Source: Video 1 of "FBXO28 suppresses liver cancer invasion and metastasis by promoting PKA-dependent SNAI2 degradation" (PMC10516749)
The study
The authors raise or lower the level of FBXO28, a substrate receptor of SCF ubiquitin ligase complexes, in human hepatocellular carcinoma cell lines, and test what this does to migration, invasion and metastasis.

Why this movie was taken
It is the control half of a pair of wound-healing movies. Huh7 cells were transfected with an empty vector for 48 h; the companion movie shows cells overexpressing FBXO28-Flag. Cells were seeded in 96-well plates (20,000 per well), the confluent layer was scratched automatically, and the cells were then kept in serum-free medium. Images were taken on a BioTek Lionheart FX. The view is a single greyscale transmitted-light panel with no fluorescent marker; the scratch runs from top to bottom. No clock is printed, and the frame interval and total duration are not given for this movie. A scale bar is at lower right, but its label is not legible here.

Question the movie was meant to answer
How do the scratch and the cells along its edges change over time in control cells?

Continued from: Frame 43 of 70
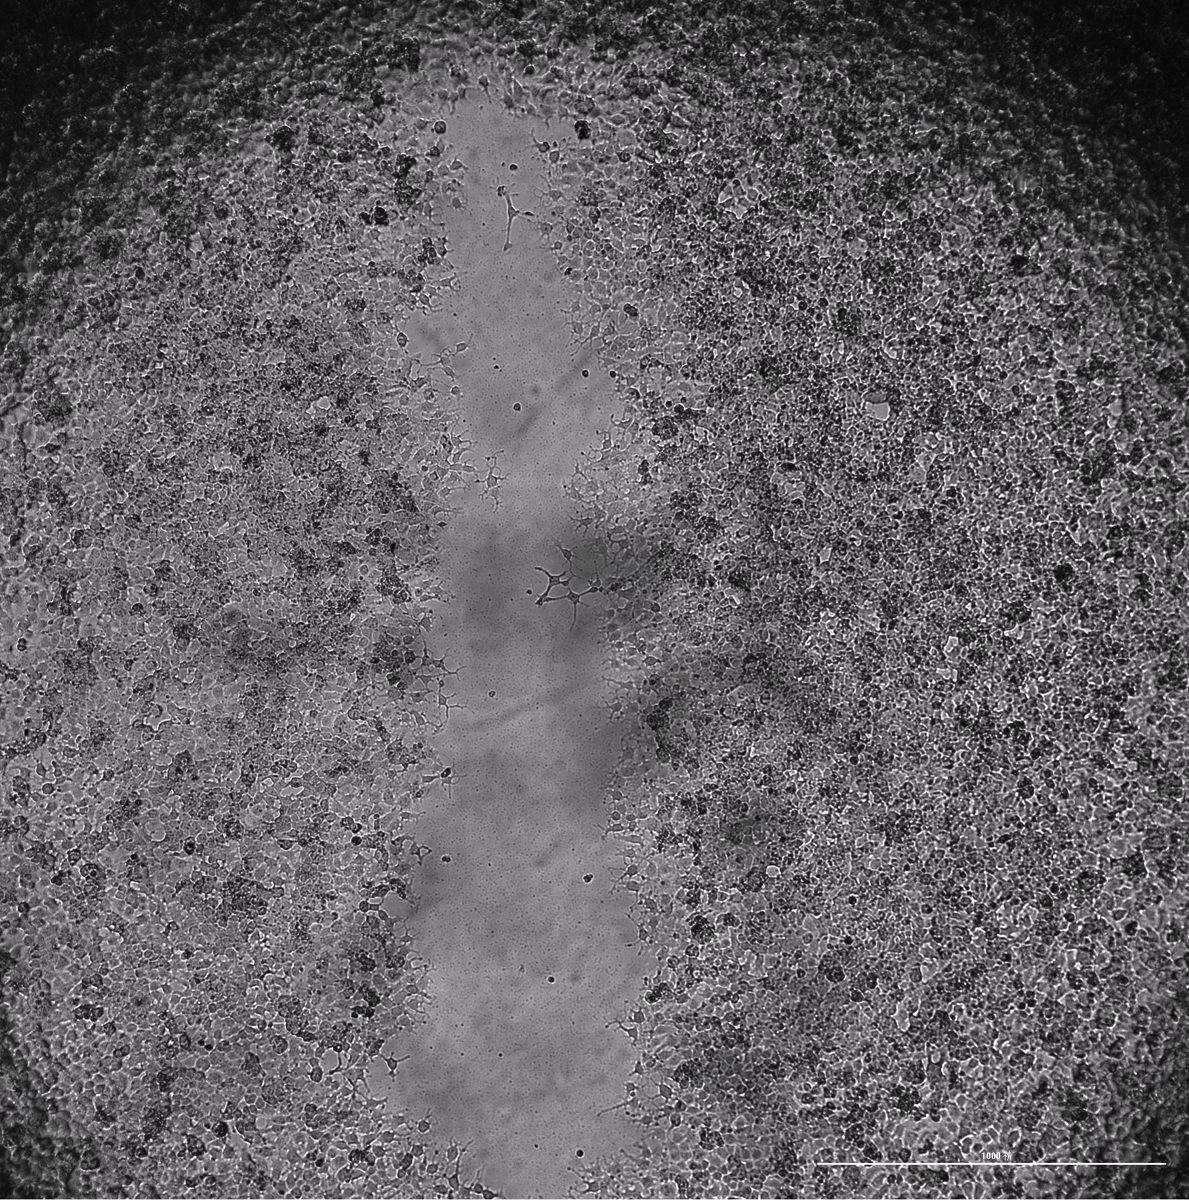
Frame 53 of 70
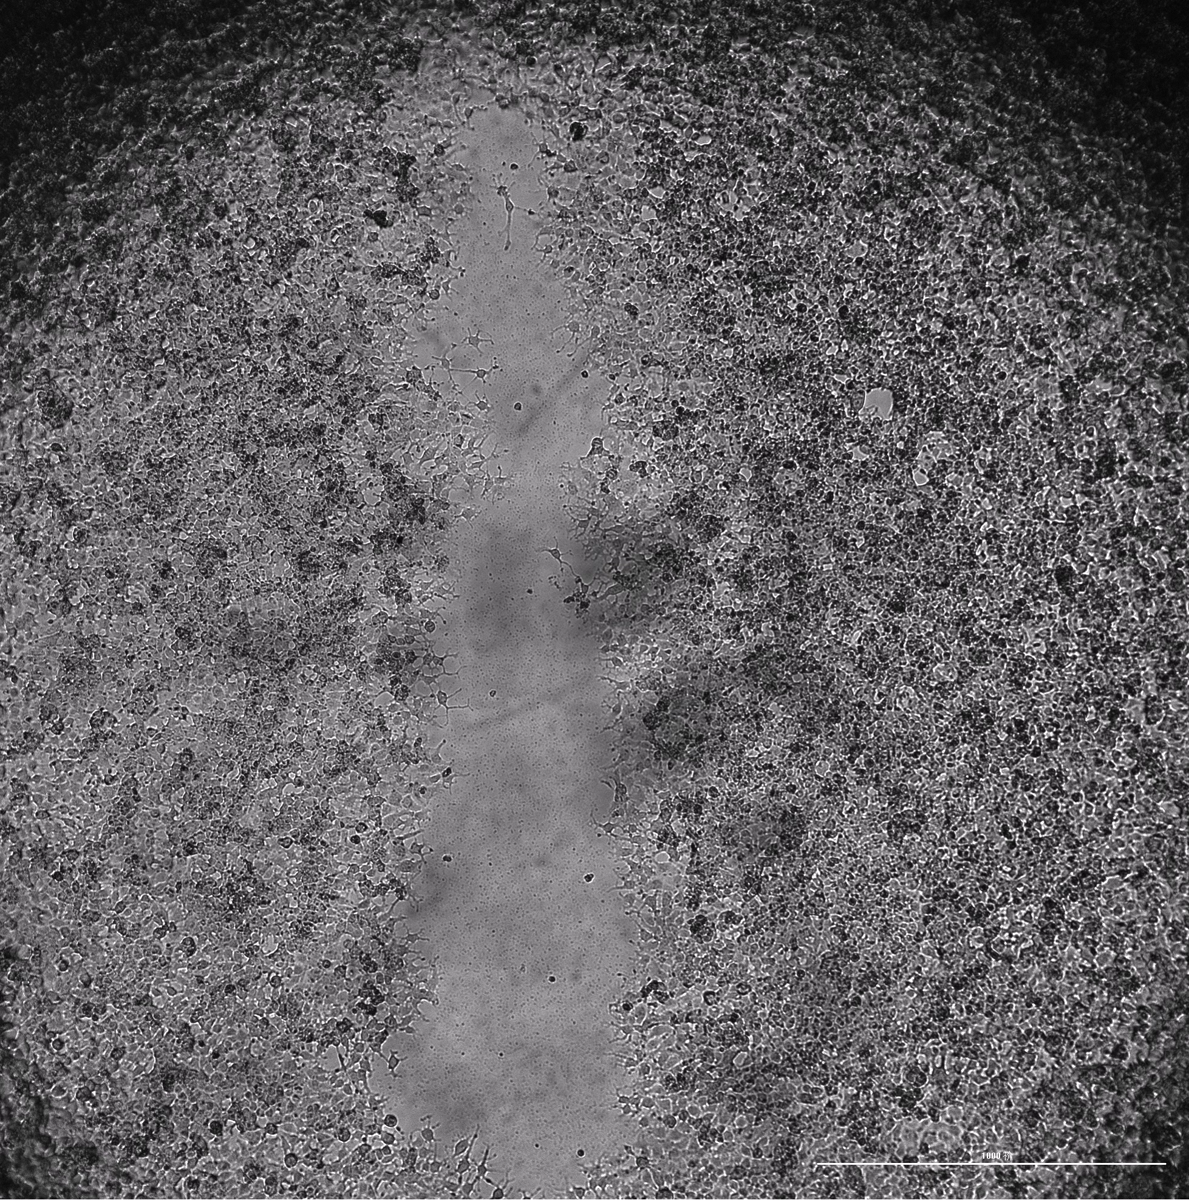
The front keeps advancing unevenly, and the lead above mid-wound passes to the left margin. Branched cells there crawl farther into the gap and more spread cells occupy the space behind them. Opposite them, the right-hand leader network has broken up, probably because some of its cells died. First the foremost cells shrink into dark, knobbly bodies and leave granular fragments on the substrate where they stood; then a cell behind them contracts too, and the remains bunch near the sheet. This differs from the earlier rounding before division: the bodies are irregular, fragments are shed, and no paired daughters appear. Apoptosis would fit, but no death marker is present. One branched cell survives at the tip, tied to the bunch by a long thread.

Lower on the right, spread cells creep inward only slightly. The three-armed cell near the top keeps its shape, though its side arm has thinned to a thread, and it makes almost no net travel.

Deep in the right-hand sheet, one pale patch has enlarged, with a smooth interior resembling the bare wound. That now favours a gap, perhaps opened by sheet tension or cell loss, although a very flat cell is not excluded. The dark clump remains in place.

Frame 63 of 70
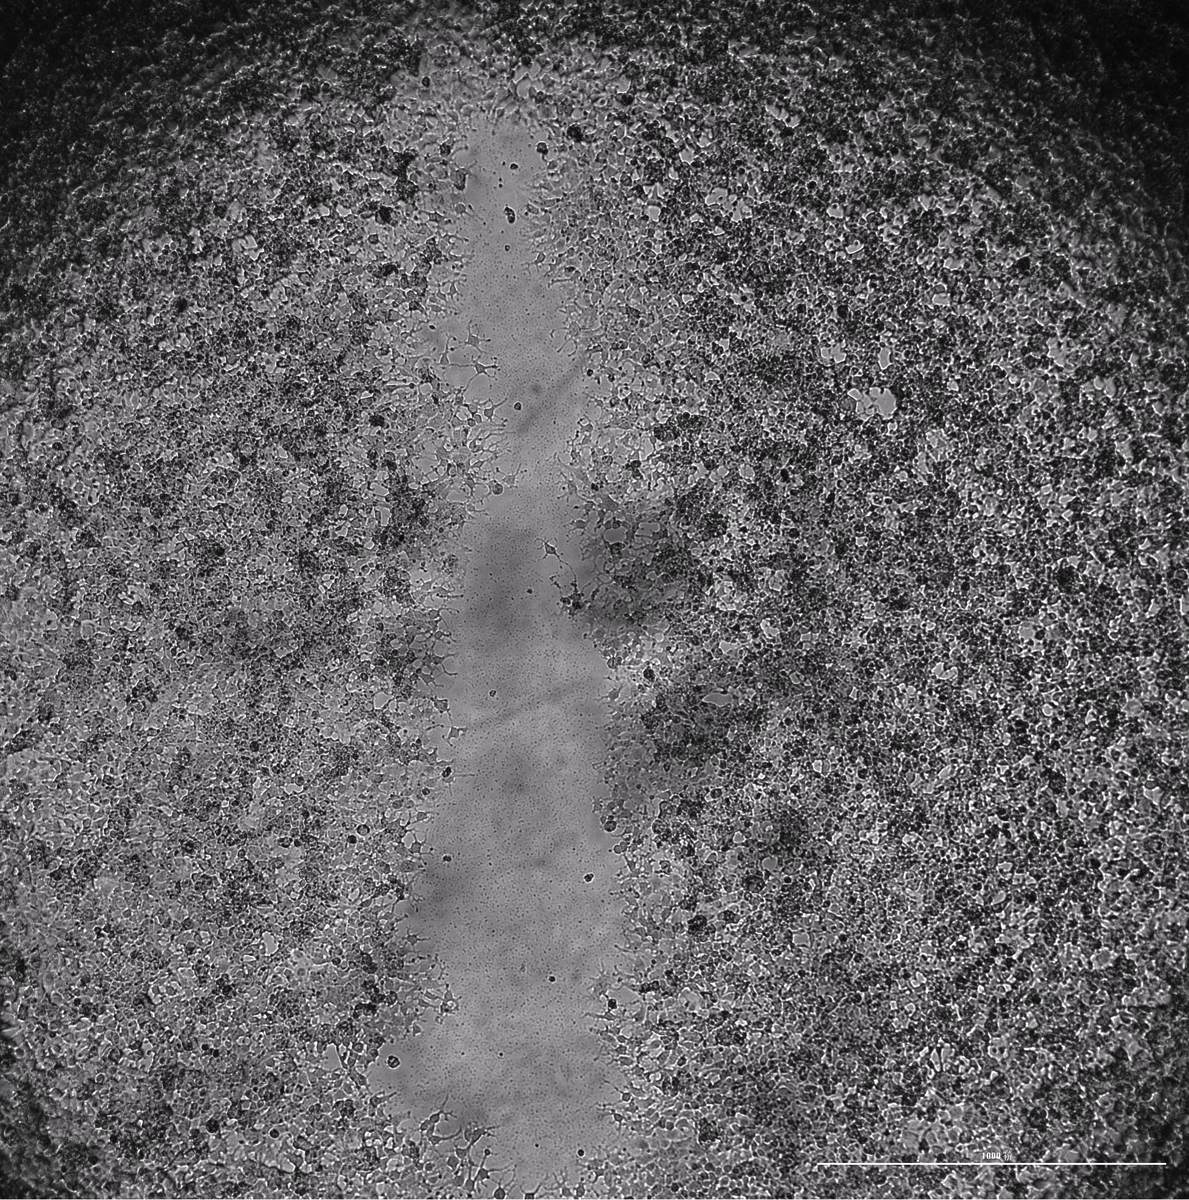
The Huh7 edge cells are still gaining ground in places, but cells are being lost at the front and the sheet behind is loosening. On the left margin, spread cells fill in behind the leaders above mid-wound, which gain some 60 µm there, and a branched cell lower down reaches farther into the gap. Along the upper right margin the sheet moves up toward the stranded cells near the top, and the lower right edge also creeps inward. Opposite the left-hand leaders, the dark bunched bodies have not respread, which strengthens the reading of death; the tip cell stays outside the sheet and has gained no ground.

Near the top, the long three-armed cell first loses its side arm, then all its processes, and becomes a dark, knobbly body with small beads left behind. No pair of daughters follows within the interval, so death is more plausible than mitosis. The neighbouring lone cell, which had earlier recovered from rounding, has also become compact.

Deep in the right-hand sheet, the pale gap widens into a lobed hole, though cells already stretch across one side of it, and more patches appear around it and in the left-hand sheet. This strengthens the gap reading: neighbours probably retract, lose adhesion or die, perhaps under serum deprivation or junctional tension. The image cannot separate these causes.

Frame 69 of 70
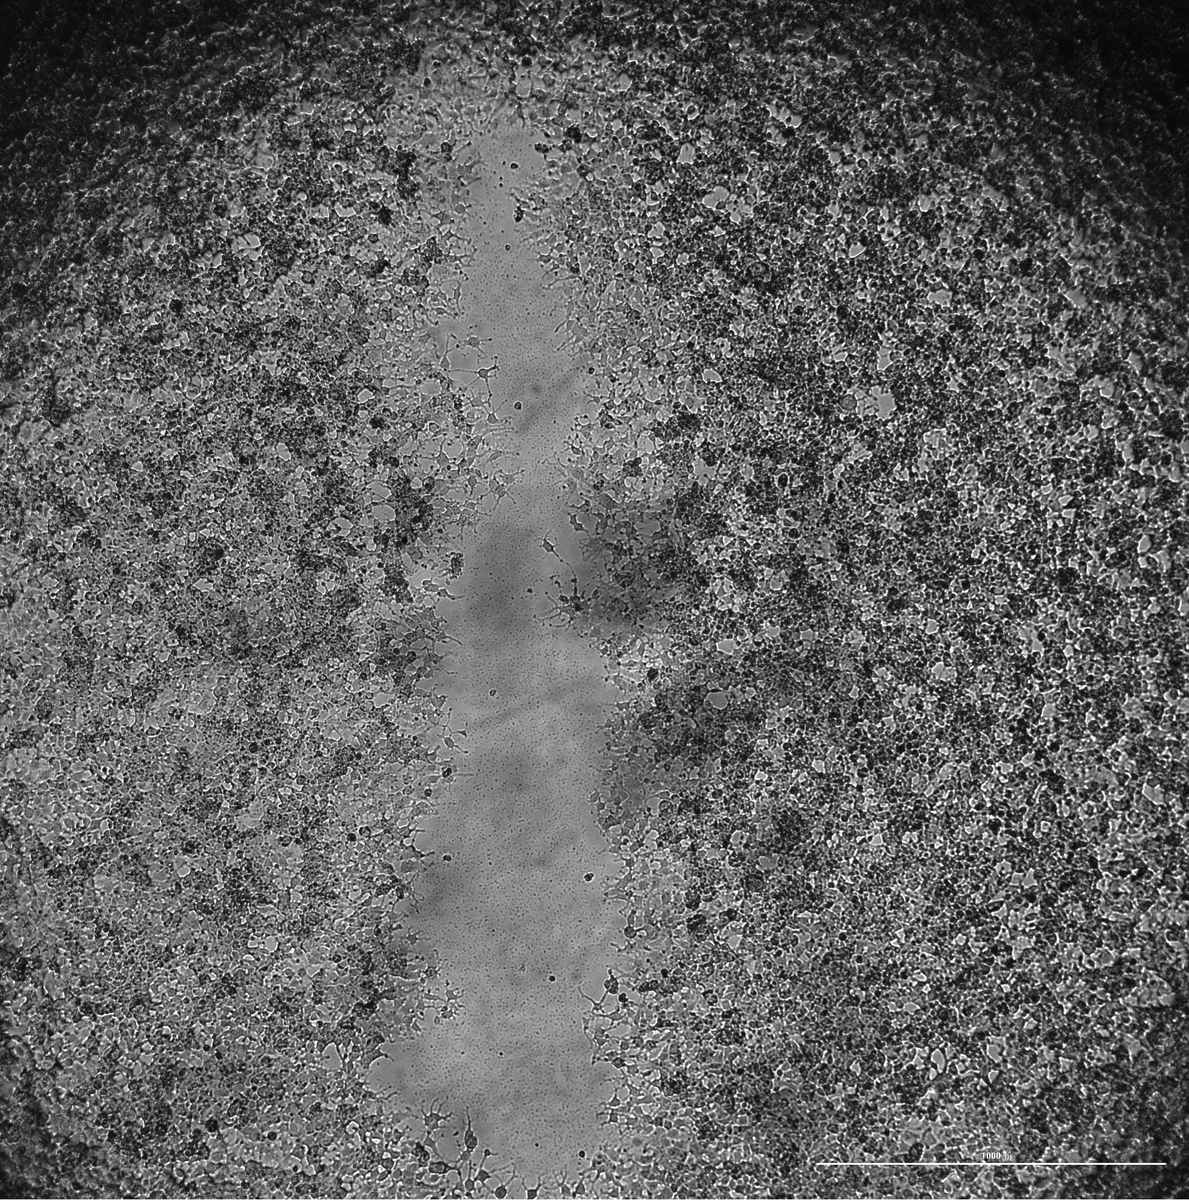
The Huh7 cells are still exploring the wound but gain little ground over this short interval, so it remains open along nearly its full length, narrowest near the top and above mid-wound, at about 45% of its starting area. The left margin scarcely moves. Opposite, a pale branched cell spreads from beneath the dark bunched bodies and sends arms into the gap. The dark bodies themselves keep their shape, so this is not clearly a recovery of the collapsed leaders; it may be a survivor or a cell that crawled in from the sheet. The tip cell stays put. Lower on the right, an edge cell throws out long processes, probably testing for new integrin grip before its body follows. The compact cells near the top have not respread, which supports death, and the right margin is now reaching them.

Deep in the right-hand sheet, the lobed hole is further subdivided as bordering cells seem to spread into it, while a few new gaps open nearer the wound. My picture of steady loosening was therefore too simple: gaps open and refill.

In this control, closure is slow and incomplete. Edge cells that crawl, divide and sometimes die do most of the work, and rows more than a few hundred µm back supply little visible inflow.

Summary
Huh7 cells with endogenous FBXO28 partly closed the scratch by crawling from both edges, and some edge cells divided on the way. Crawling probably used actin-driven protrusion, integrin grip and myosin contraction, though no label shows these. Each image is shown twice, so two frames make one time step. The companion movie prints a clock with 2 h steps; if this movie follows the same schedule, frames 1–69 span about 68 h.

In frames 1–3 the gap stayed open while three left-edge cells rounded up; by frames 5–7 each had become two daughters. By frame 13 edge cells on both sides had entered the wound. Around frames 25–29 the foremost cells on both margins rounded up, one with a visible chromosome plate, and divided; the daughters respread and led. Pale, spread cells filled in behind, making parts of the front continuous. After frame 45 some right-hand leaders broke into dark, knobbly bodies and probably died, while the left margin led above mid-wound. By frame 63 two cells near the top had also become compact. Holes opened in the sheet behind, and some partly refilled.

The mean gap fell from about 670 to 300 µm, leaving 45% of the area. Packed cells about 130 µm behind the right edge moved some 30 µm toward the wound, those 300 µm behind about 10 µm, and those beyond about 450 µm did not move toward it, so deep rows contributed little.

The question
The movie answers the question clearly for visible behaviour, and partly for rate and mechanism. In control cells the scratch narrows from both sides but does not close: 88% of the area is left at frame 13, 65% at 33, 54% at 53 and 45% at 69, so narrowing slows. Edge cells change from ragged (1) to spread and branched (13–33), with more connected cells behind them later (43–69). Stationary fragments in the gap confirm that the margins really moved. On the assumed 2 h steps, each margin advanced at roughly 2–3 µm per hour. Divisions at the edge are visible, but their share of closure was not measured. The companion FBXO28-Flag well kept about 62% of its area over the same number of frames, but it began wider (about 840 µm) and with a sparser left sheet. In absolute terms it narrowed by about 315 µm against 370 µm here. One well each cannot establish an effect; that needs replicate wells.

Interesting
1. Holes open within the sheet far from the scratch, first clear at frame 43 and widest around 53–59. Similar holes appear late in the companion well, so they are not peculiar to this one. Cell death, retraction or junctional tension under serum deprivation could cause them. I am fairly sure gaps form, unsure why. Test with a death dye, an E-cadherin reporter, serum add-back, and an unscratched well.

2. Leading cells divide at the wound edge in serum-free medium (frames 1–7 and 25–29), and later some leaders fragment (45–53) or become compact (59–63). Division may supply new leaders and death may remove them, so net advance could depend on both as well as on crawling. I am confident of the divisions and moderately sure of the deaths. Use a nuclear label and a caspase reporter, and compare closure with and without a block of division.

3. Dark clumps near the right margin lag while pale, spread cells move ahead of them (13–33). Scratch-damaged cells may fail to lead, so less injured neighbours take over. I am moderately sure of the bypassing and unsure about damage. Test with a viability dye at scratching, cell tracking, and a removable-barrier gap that avoids injury.

